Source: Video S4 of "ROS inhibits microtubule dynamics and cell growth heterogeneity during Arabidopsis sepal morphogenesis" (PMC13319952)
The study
The authors ask how reactive oxygen species (ROS) relate to cortical microtubules and to cell growth in developing sepals of Arabidopsis thaliana. They compare wild type with ftsh4-5, a null mutant of a mitochondrial protease, known from earlier work to have elevated ROS and sepals of variable size and shape.

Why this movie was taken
To look at microtubules on a finer timescale than the authors' 5 min series. Top row: wild type; bottom row: ftsh4-5; four fields each, the columns not labelled. The grey signal is GFP-MBD, a microtubule-binding domain that marks microtubules. Sepals are at stage 5 (stage 7 if this is Video S5). Each frame should be a maximum projection of a 9-slice confocal stack (0.3 µm steps), about 10 s apart, registered afterwards, so panel edges may shift. The clock runs from 00:00:00 to 00:03:10. Scale bar 4 µm.

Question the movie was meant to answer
How do individual microtubules behave over about three minutes, and does this differ between wild type and ftsh4-5?

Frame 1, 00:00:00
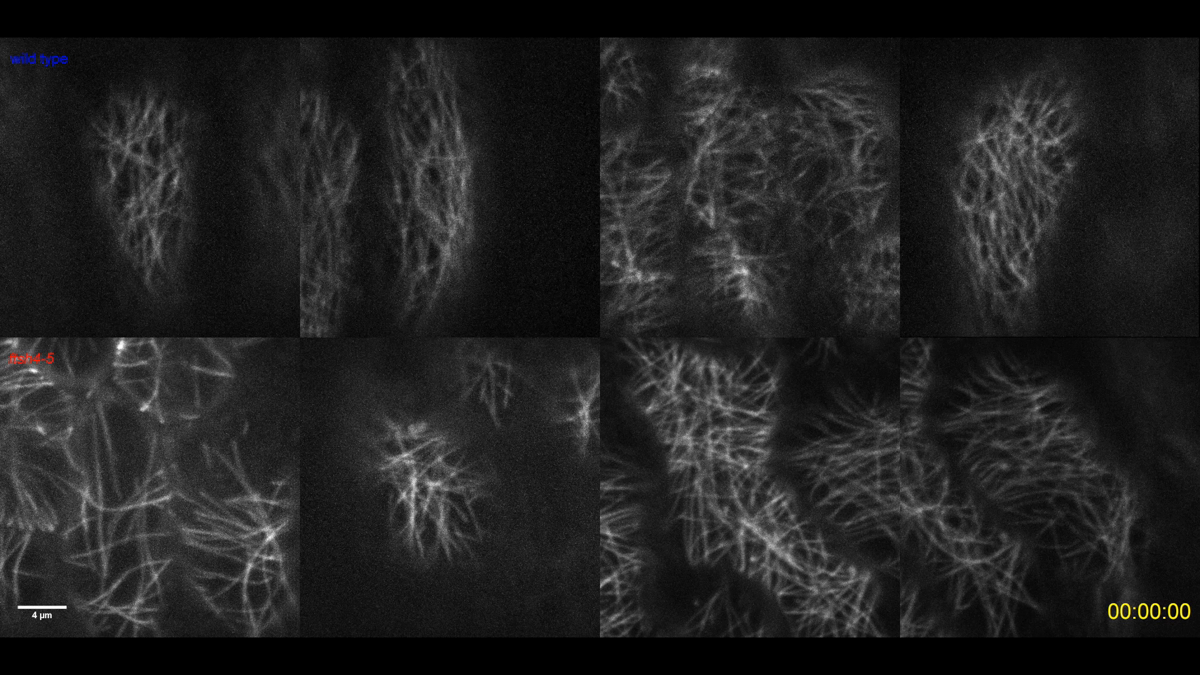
Epidermal cells of a young sepal hold their microtubules in a thin cortical layer just under the plasma membrane, and GFP-MBD makes that layer visible. In plant cells generally, these polymers grow and shrink mainly at their plus ends, while nucleation on existing microtubules, zippering into bundles and katanin severing reshape the array. The array guides cellulose synthase, so its alignment biases the direction in which the wall yields. The ftsh4-5 mutant lacks a mitochondrial protease and has elevated ROS, so the movie asks whether individual microtubules behave differently there over three minutes.

At the start, both genotypes have populated cortical arrays. In three wild-type fields, elongated cells carry dense, crossing networks biased along the cell's long axis; in the other, neighbouring cells hold finer meshes of mixed orientation. The mutant cells vary more: one field has sparse, long, well-separated filaments, probably including bundles, whereas two others have dense arrays with many filaments running across the cell and a thick strand where several converge. Those two dense fields overlap and show some of the same cells, so the four mutant fields are not four independent samples. The dark gaps between arrays are probably cell borders curving out of the imaged depth, which would also explain the small isolated mutant patch as the top of a bulging cell. So few fields cannot establish a genotype difference, and a single time point says nothing yet about turnover.

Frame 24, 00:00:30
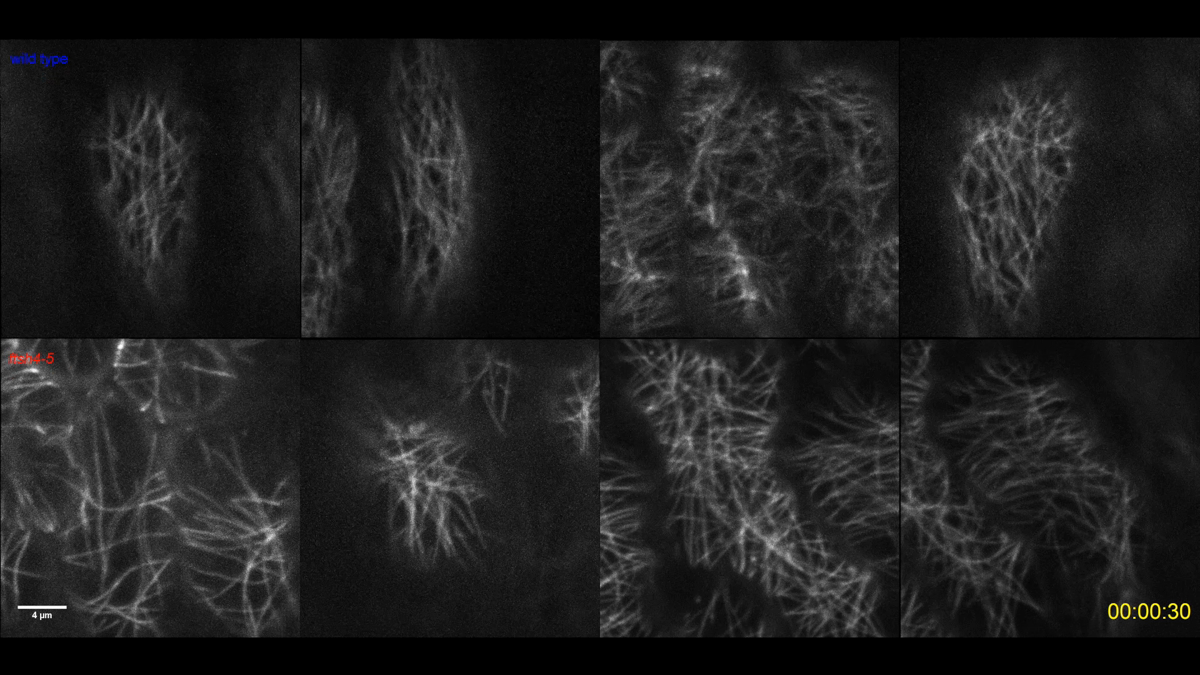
The cortical arrays are already turning over filament by filament, while each cell's overall alignment holds. The clearest case is in *ftsh4-5*, beside the small splayed patch: among a few separate filaments, the one farther from the patch lengthens at its free end by about 1 µm in 30 s, roughly 2 µm per minute, toward the tip of its neighbour. Its base stays put, so this looks like end growth. That is slower than the 7 µm per minute reported for plus ends in Arabidopsis cotyledons (PMC5443160). The patch itself keeps its splayed pattern.

In the wild-type cells with fine meshes, thin microtubules and the gaps between them rearrange from one time point to the next. A thick strand in the same field stays in place, but short filaments fan from its sides like a comb, so it may be a cell edge rather than a bundle. In the elongated wild-type cells the crossings change, and the long-axis bias persists.

Many long filaments in the sparse mutant field remain traceable, although some of the parallel ones at its edge fade, where a small change of depth could also remove them. No genotype difference in turnover is evident yet.

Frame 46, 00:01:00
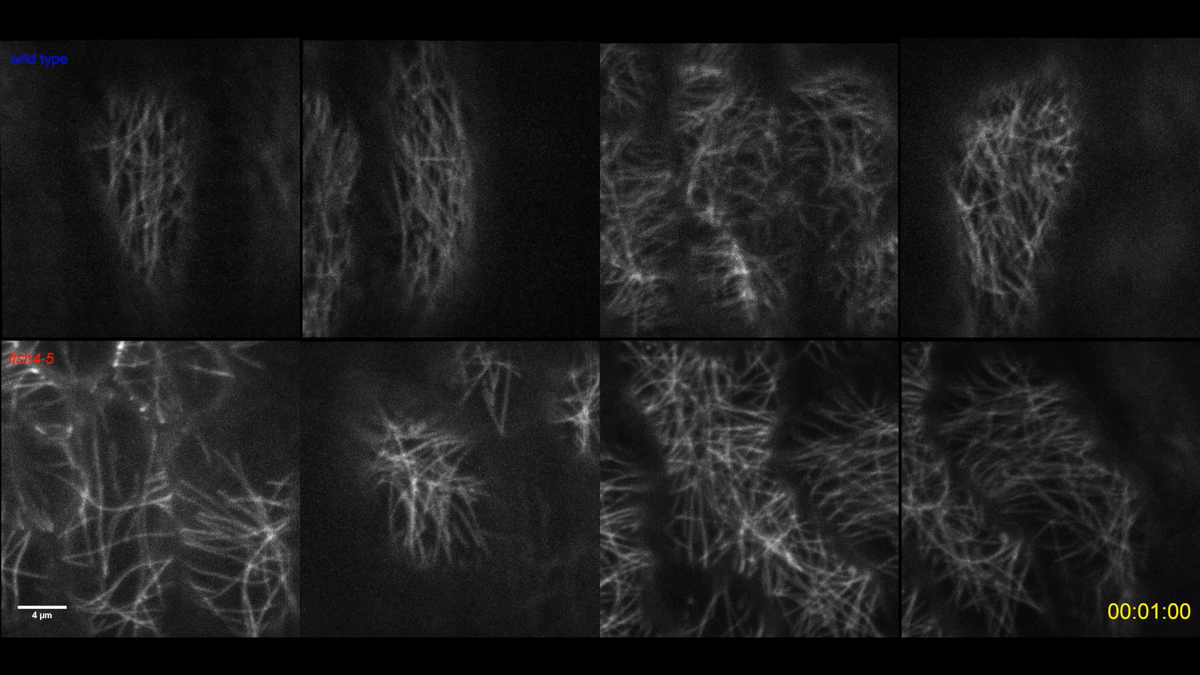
Both genotypes keep exchanging individual microtubules while the cell-scale arrays hold, so array order now outlasts many of its thin filaments by at least a minute. In the first elongated wild-type cell, some oblique crossings give way to clearer lengthwise filaments. In the fine-meshed wild-type field, thin filaments are replaced on both sides of the comb-like strand, which stays in place as a cell edge would.

In *ftsh4-5*, the filament growing beside the small patch reaches its neighbour at about 00:40, and the two now form a V. Once their tips meet, the V stops lengthening, so the encounter may have halted growth; other plant cells pause, bundle or undergo catastrophe at such encounters (PMC4715342), and these frames do not say which applies. In the sparse field, several filaments in the uppermost cell fade, while the curved strands and the convergence in the neighbouring cell remain. The diagonal strand in the dense mutant cell also stays put.

Crossings probably disappear by depolymerisation, perhaps after severing, but these frames do not resolve which. Turnover still shows no clear genotype difference by eye, partly because filament density differs so much among fields.

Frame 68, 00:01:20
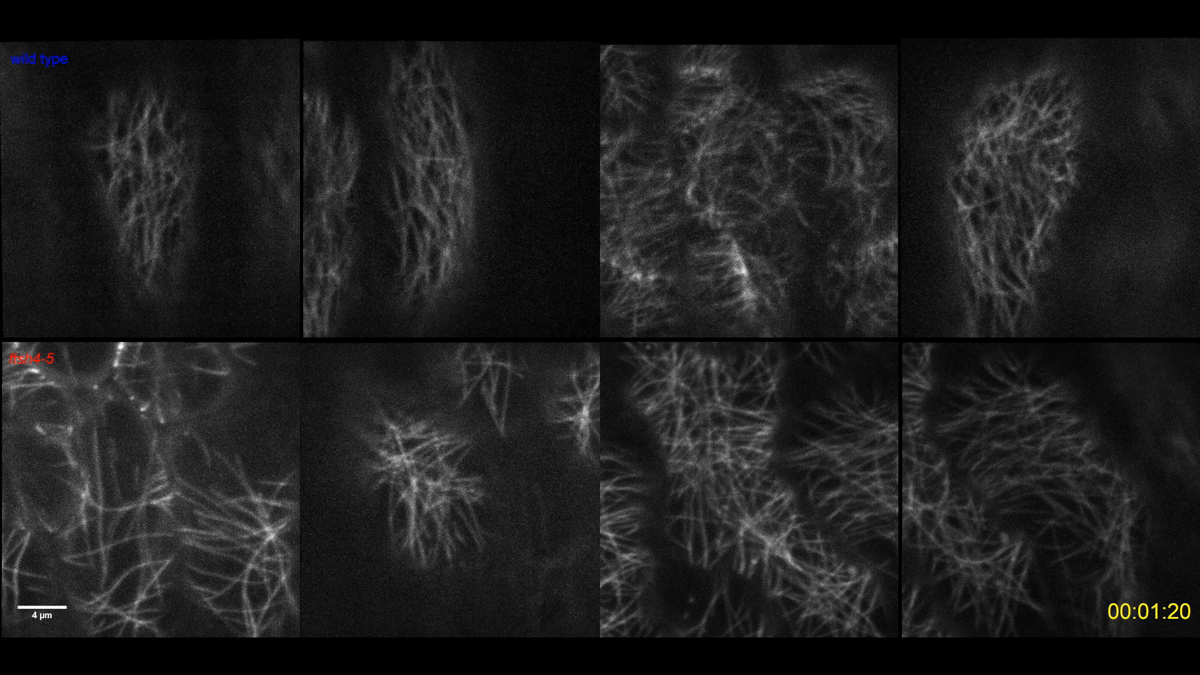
Twenty seconds of turnover edits the arrays without reorienting them. At the roughly 2 µm per minute seen in the mutant V, a growing end would advance less than 1 µm in this time, and at the 7 µm per minute reported in cotyledons (PMC5443160) about 2.5 µm, either way consistent with the modest local changes. In the elongated wild-type cells, lengthwise filaments now look more wavy and separated by clearer gaps, perhaps through zippering or loss of thin members. One short transverse microtubule in the second cell stays put, so being off-axis does not mean immediate removal. In the fourth cell, a filament running across the lower end becomes traceable from flank to flank.

In *ftsh4-5*, the V near the small patch persists with its apex fixed, which fits two real filaments that met rather than a momentary focus change. In the dense cell, the convergence dims slightly while transverse filaments beside it remain.

The comb-like wild-type strand sharpens into a straighter line, strengthening its reading as a cell edge seen in projection. Still no clear genotype difference in turnover.

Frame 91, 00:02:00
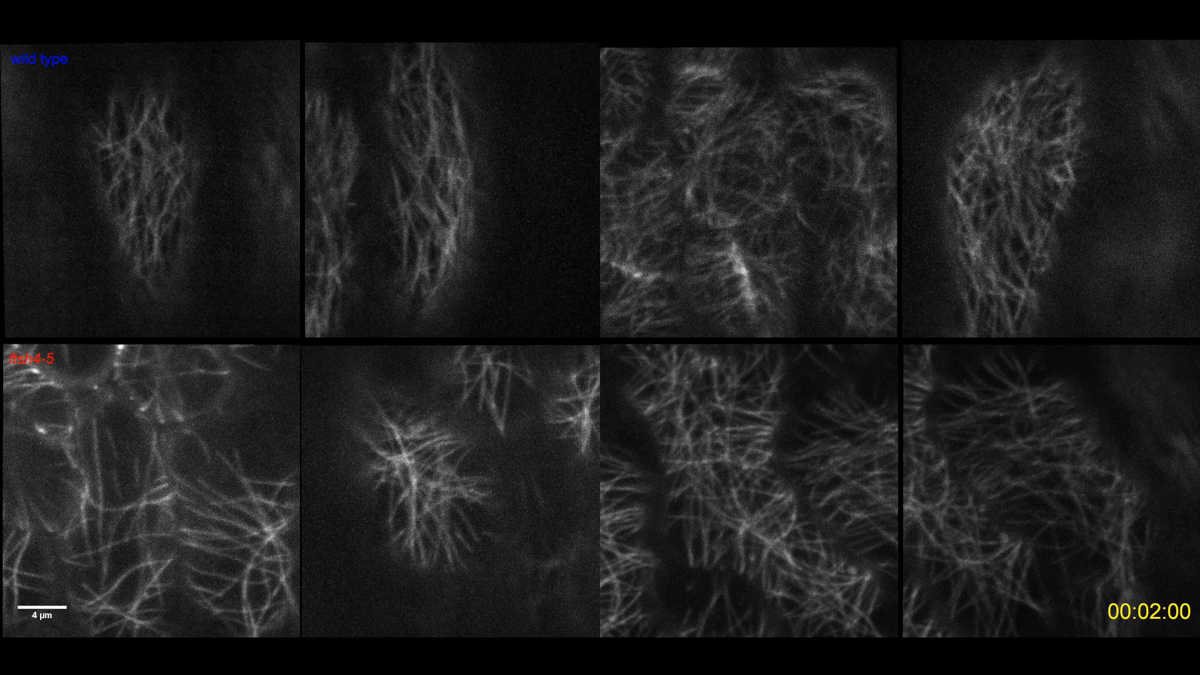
Selective loss of single microtubules is now clearest in the second elongated wild-type cell. Its transverse microtubule, about 3 µm long, still spans its full length at 01:30, is reduced to a remnant at one end by 01:40 and is gone by 01:50, while the lengthwise filaments around it remain. The remnant suggests shrinkage from the other end at 10 µm per minute or more, which fits catastrophe: plus ends in Arabidopsis cotyledons shrink at about 19 µm per minute, faster than they grow (PMC5443160). Severing at crossings could have started it. This off-axis filament had lasted about 90 s, so its end was sudden rather than its life short. Its loss slightly sharpens the cell's long-axis bias, and gaps between the remaining strands are clearer, but one filament does not show that off-axis microtubules are preferentially removed.

In *ftsh4-5*, the bright convergence in the dense cell keeps losing contrast, a little more than the array around it, which also fades; overlapping members may be depolymerising. Near the small patch, the V holds while more filaments appear around it and the patch's ends spread outward, through growth or a gradual change in imaged depth. Both genotypes remodel locally, still without a clear difference in rate.

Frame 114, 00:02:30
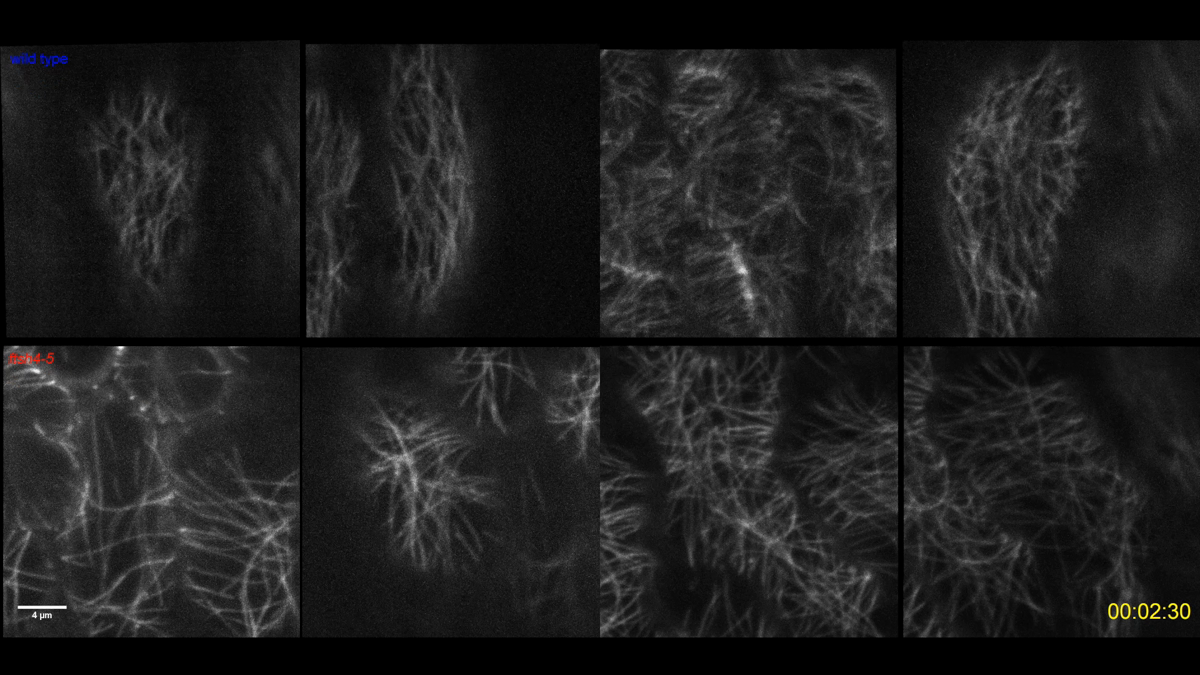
In *ftsh4-5*, one arm of the V beside the splayed patch now shrinks, giving the clearest end dynamics so far. The filament that grew in to form the V is intact at 02:00, but by 02:30 its free end has retreated by about 2.4 µm, roughly 5 µm per minute, while its neighbour keeps its tip. A depth change should not shorten one and spare the other, so catastrophe is the better reading, after more than a minute of contact. In the fourth mutant field, a steep filament extends by about 3–4 µm across the mostly transverse array between 02:10 and 02:30, probably by growth, though it appears fast enough that focus may contribute. Off-axis microtubules are thus added as well as lost.

In the fourth wild-type field, the filament running across the lower end of the cell, traceable since about 01:20, is still there, which weakens any idea that the cell simply clears off-axis polymers. In the second wild-type cell, finer filaments partly refill the earlier gaps, so that separation was temporary.

Beside the splayed patch, faint lengthwise filaments first detectable about a minute in strengthen together, which suggests a slow shift into deeper cortex. By eye, turnover still does not separate the genotypes.

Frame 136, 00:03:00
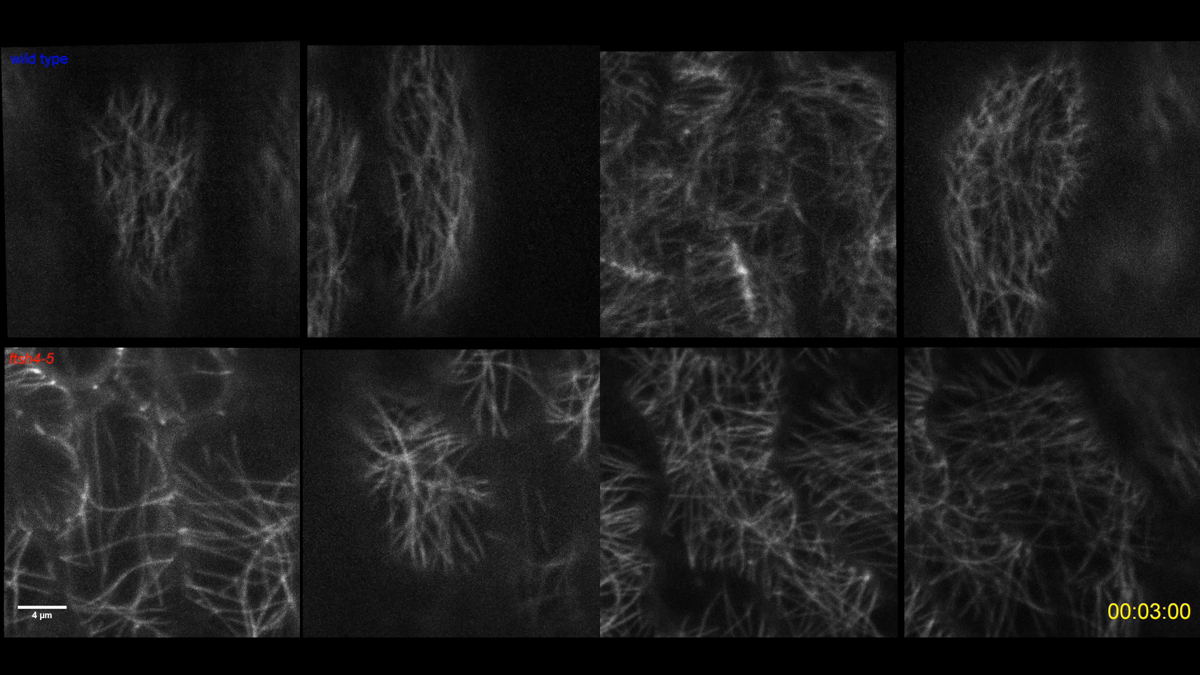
The shrunken arm of the mutant V is rescued: its end pauses near 02:40 and by 03:00 has grown back by about 0.7 µm, close to 2 µm per minute, so this one *ftsh4-5* microtubule (or small bundle) has now grown, shrunk and regrown. In the fourth *ftsh4-5* field, the steep filament that had just extended loses its outer stretch, next to the cell border, between 02:30 and 03:00, while its inner stretch, about 4–5 µm long, remains and brightens. Depolymerisation from the outer end, perhaps after severing at a crossing, would explain this partial loss better than a focus shift, which should dim its neighbours too. Minus ends known from other cells shorten far more slowly (PMC5443160), so simple treadmilling is unlikely.

Off-axis filaments can also last: the one crossing the lower end of the fourth wild-type cell is still there, more than 90 s after it became traceable. Angle alone therefore does not set lifetime.

In the dense *ftsh4-5* cell, the diagonal strand becomes less continuous among crossing filaments, so its persistence was only temporary. The faint filaments beside the splayed patch keep strengthening together, again consistent with the imaged depth moving inward. Turnover still does not visibly separate the genotypes.

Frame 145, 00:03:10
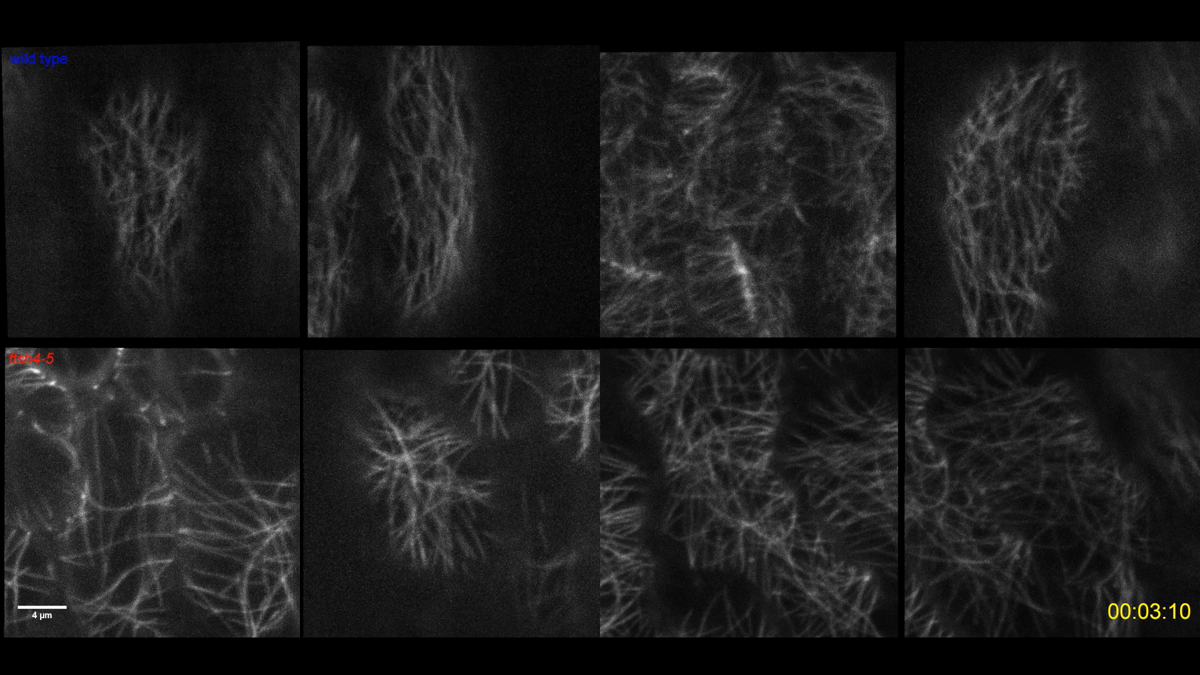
Ten seconds is too short for either genotype to do more than edit filament ends and overlaps, so the arrays finish the movie much as they stood at 03:00. In the second wild-type cell, the bright convergence along one flank holds its place and brightness. The off-axis filament at the lower end of the fourth wild-type cell persists, now nearly two minutes after it became traceable. In *ftsh4-5*, the splayed patch and the filaments that made the V are all still present, and the rescued arm lengthens a little further. The inner stretch of the steep filament and the long curves of the sparse field also remain.

Over the whole movie, individual microtubules appear, lengthen, shorten or vanish within tens of seconds, while most cells keep their overall alignment for at least three minutes. By eye, single microtubules behave in similar ways in both genotypes. Wild-type arrays change somewhat more from minute to minute here, but filament density, depth drift and overlapping mutant fields could produce that, so a real effect of the mutation on growth, shrinkage or severing is neither shown nor excluded.

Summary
Sepal epidermal cells keep their cortical arrays by continually replacing the microtubules within them, and GFP-MBD shows this in both genotypes. Thin filaments and crossings change by 00:30, while most cells keep their overall alignment to 03:10. One filament beside the splayed *ftsh4-5* patch shows the dynamics best: it grows at about 2 µm per minute, meets its neighbour near 00:40 to form a V, holds until 02:00, shrinks by about 2.4 µm by 02:30, then regrows. In the second wild-type cell, a transverse microtubule that had lasted about 90 s is gone by 01:50, probably by catastrophe. In the fourth wild-type cell an off-axis filament spans the lower end from about 01:20 to the end. In the fourth *ftsh4-5* field a steep filament extends inward by 02:30, then loses its outer stretch while its inner stretch remains.

Some changes are probably not turnover. Beside the splayed patch, faint filaments strengthen together from about 01:00, while cells at the edge of the sparse mutant field lose surface filaments and become outlines, suggesting that the imaged depth moved inward. End growth, shrinkage and rescue are resolved for a few filaments; zippering and severing are not.

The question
The movie answers this partly. Individual microtubules grow, persist or vanish over tens of seconds, within arrays whose alignment mostly lasts three minutes. The best evidence is 00:00–00:40 and 02:00–03:10 (the *ftsh4-5* V), 01:30–01:50 (wild-type loss) and 01:20–03:10 (wild-type persistence); 00:00 against 03:10 shows the lasting alignment.

By eye I see no clear genotype difference in the behaviour of single microtubules. Measured over whole arrays, wild-type patterns change faster: images a minute apart correlate at 0.62–0.74, against 0.78–0.88 in *ftsh4-5*. This does not establish slower mutant turnover. The same measure overlaps in the authors' other ten-second movie (0.61–0.80 against 0.66–0.80), two of the four mutant fields show the same cells, and filament density and depth drift differ among fields. Array layout varies more among the mutant fields, though cell type or position could explain it. Rates need many tracked ends, and ROS is not reported here.

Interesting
1. In the third wild-type field, a comb-like cluster sharpens from about 01:20 into a thick line with short filaments fanning from both sides. It is probably a cell edge rather than a bundle, since the authors' other movies show such bright, fringed lines between cells. In young leaf epidermis, new crosswall edges collect γ-tubulin complex proteins and microtubules grow away from them (PMC3212562), which could make such a comb. Fairly sure of the edge, unsure of nucleation; a membrane marker with a plus-end marker would decide.

2. Off-axis microtubules have unequal fates: one lasts about 90 s and then vanishes within 20 s, another lasts nearly two minutes. Protection at crossings or by bundling could matter more than angle; in leaf cells most catastrophes follow encounters with other microtubules (PMC4715342). The events are fairly clear, the cause is a guess. Tracking many filaments with a plus-end marker, and comparing katanin mutants, would test it.

3. In the sparse *ftsh4-5* field, bright spots sit along the borders of the uppermost cells throughout. They could be filaments seen end-on at side walls, bundle ends or nucleation sites. Low confidence; beaded borders occur in both genotypes in the authors' other movies, so this is probably not a mutant trait. Imaging a γ-tubulin-complex marker alongside a membrane marker, in both genotypes at matched positions, would distinguish these.

